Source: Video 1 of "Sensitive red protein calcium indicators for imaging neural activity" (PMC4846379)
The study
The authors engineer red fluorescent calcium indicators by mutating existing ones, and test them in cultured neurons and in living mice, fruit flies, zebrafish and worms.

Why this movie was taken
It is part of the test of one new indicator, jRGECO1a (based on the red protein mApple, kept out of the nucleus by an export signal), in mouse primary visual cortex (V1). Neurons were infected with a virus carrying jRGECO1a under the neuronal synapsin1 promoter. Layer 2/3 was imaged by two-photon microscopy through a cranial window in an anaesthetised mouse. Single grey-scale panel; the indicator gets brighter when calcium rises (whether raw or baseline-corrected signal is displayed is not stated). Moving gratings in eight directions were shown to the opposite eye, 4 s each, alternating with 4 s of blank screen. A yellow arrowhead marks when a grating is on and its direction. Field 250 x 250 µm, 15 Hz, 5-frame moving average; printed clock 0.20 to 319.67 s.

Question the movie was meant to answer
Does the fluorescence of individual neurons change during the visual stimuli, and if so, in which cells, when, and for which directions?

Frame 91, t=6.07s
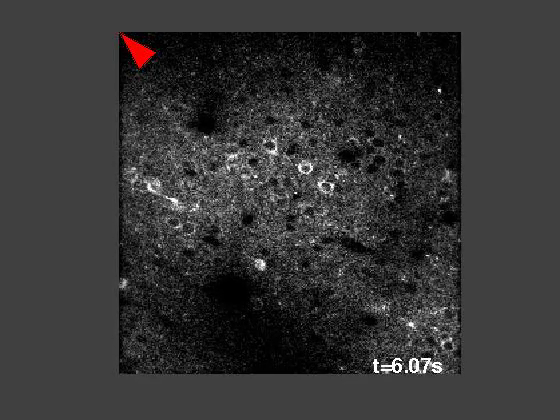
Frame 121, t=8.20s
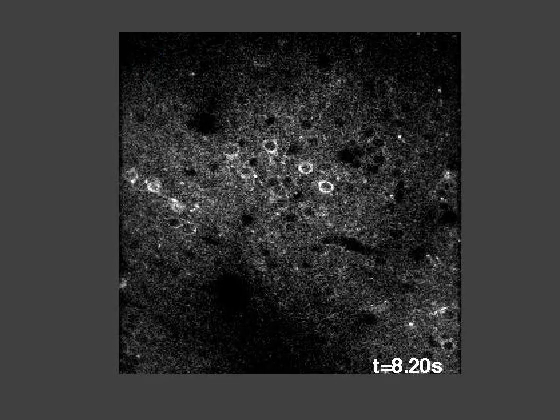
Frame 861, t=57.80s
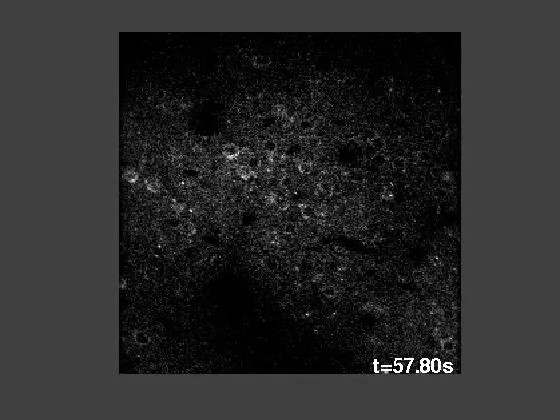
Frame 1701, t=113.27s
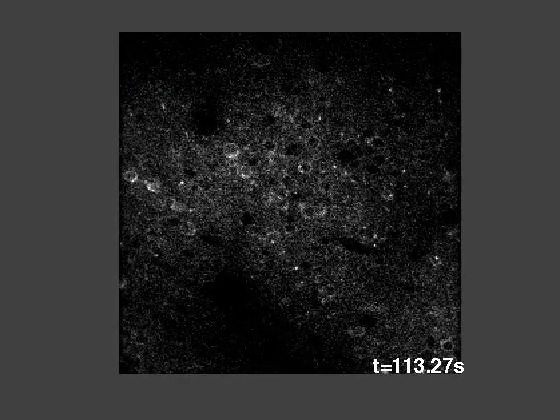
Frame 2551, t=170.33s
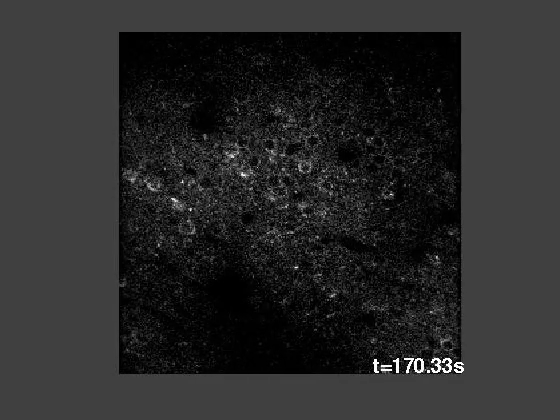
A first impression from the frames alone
A neuron that fires on the blank screen after gratings, whatever their direction, and mostly in one period of the recording. Seen: this soma is dark during gratings and lit on blank screens (e.g. 82.33, 91.40 and 155.40 s). The notes count it after 16 of 39 completed gratings, covering all eight directions, usually 0.7-2 s after offset and mainly between 65 and 154 s. Its pattern is the opposite of the tuned neighbours. Inference: it may be suppressed by gratings and rebound at offset, or be driven by the luminance or contrast change, or join a network state that gratings suppress. The confinement to about 90 s suggests a dependence on brain state such as anaesthetic depth.

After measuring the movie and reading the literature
Scattered cells fire together after gratings stop
In one anaesthetised mouse, a few visual-cortex cells and scattered small processes repeatedly lit up together one to two seconds after a moving pattern disappeared, whatever its direction, mostly in the middle part of the recording.

What cannot be tested comes first: there is one mouse, one field, a fixed 8 s cycle, and no long blank, EEG or cell label. Whether grating offset causes the events, and by what mechanism, is therefore inference.

The observation is real, but it merges two somata. The one right of the elongated vessel (S) is lit in the frames named, yet alone it is weak: 8 of 39 offsets against 3 of 39 gratings, and without surround subtraction it is not dark during gratings. The quoted counts belong to a soma lower down (T): 16 of 39 offsets, 1 of 39 gratings, peaks 1.57 ± 0.60 s after offset, 1-3 events for each direction and no detected direction effect. T passes a phase shuffle (p=0.0005), whereas grating-driven neighbours go the other way.

Timing is restricted but less tightly than stated: T fired after 0 of 7 offsets before 64 s, 11 of 12 to 152 s, 5 of 11 to 240 s and 0 of 9 later.

The events are shared. A third soma (V) fired after 10 of 39 offsets and no grating, and all 10 were T offsets, as were all 8 of S (within 64-245 s, p=0.007 and 0.026). Twenty-five of 219 spots were blank-dominant; collapsed to 11 clusters, because processes may belong to one cell, they still co-fired within the window (p=0.0017). Membership varies: V and S overlap no more than chance in the window, and another soma, E, did not follow T. I therefore do not claim a fixed ensemble.

Distant neuropil stays higher in T-event blanks (16 against 7), although preceding grating responses were equal. It shows a slower decline rather than a bump. Motion and light leak do not explain the events.

I favour a state-gated population event at offset (about 60%). The main rival, spontaneous events released when gratings cease (25%), survives: latency clustering holds for T (p=0.014) but not V (0.10) or S (0.36). The blank has mean luminance, so full-field dimming is not the cue.

None of the source figures opened plots this, including every one showing grating responses. Video 2 shows no repeat, but tests other compartments. The nearest paper describes late V1 activity after brief flashes, tuned and absent beyond 200 ms. What remains new is a sparse, shared, time-limited version after long gratings under anaesthesia. Long blanks, varied grating durations and simultaneous LFP would decide its cause.

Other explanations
1. Spontaneous population events that gratings suppress, released in the blank (about 25%). For: absent in gratings; V and S latencies are compatible with any time in the blank. Against: T clusters at 1.6 s (p=0.014), which release might also produce. Not excluded.

2. Cell-intrinsic OFF, suppressed-by-contrast or interneuron response (about 10%). For: blank preference without direction tuning. Against: switched on only for part of the recording, and shared across 3 somata and 11 clusters. Class unlabelled.

3. Entrainment to the 8 s cycle (about 4%). For: T fired on ten consecutive offsets, 80-152 s. Against: later events skip cycles yet stay at offset. Fixed period prevents separation.

4. Artefact of z-motion, light leak, subtraction or scaling (about 1%). Against: checks. Part of the 37/219 weak 'OFF' spots of a check may be subtraction effects and are not used.

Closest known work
Nearest: PMC4537103 (opened at passages). Awake mouse V1 L2/3, late activity starting hundreds of ms after a grating flash and lasting about 2 s. Same: delayed post-stimulus activity, also seen by calcium imaging. Differs: there orientation-selective, in virtually all cells, LFP form absent for flashes over 200 ms; here after 4 s gratings, no detected direction effect, few cells, time-limited, anaesthetised. Those differences are what is left as new.

PMC3504086 (opened at passages): under deep isoflurane, stimulus-triggered V1 bursts that depend on state; the long second component was 'not coupled to stimulus offset'. Electrophysiology, no cell identities.

PMC4338011 (opened at passages): isoflurane raises spontaneous correlations in V1 and stimulation lowers them; this supports rival 1. No offset events in passages read.

PMC7591255 (opened at passages): VIP cells suppressed by contrast, awake; no synchronous offset events in passages read.

PMC8057817 (abstract only): network OFF responses in auditory cortex.

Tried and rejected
Motion or focus and light leak: rejected. Direction effect in T: none found, low power. Dependence on preceding grating response: none (rho=-0.03, p=0.89). Single-neuron account: rejected. Fixed ensemble: withdrawn because membership varies. Effect on the next grating: withdrawn, not robust over all offsets. Median pair correlation: did not distinguish OFF from ON spots. Frames every 8th, so timing finer than 0.5 s is unresolved. One script failed; one search was refused.

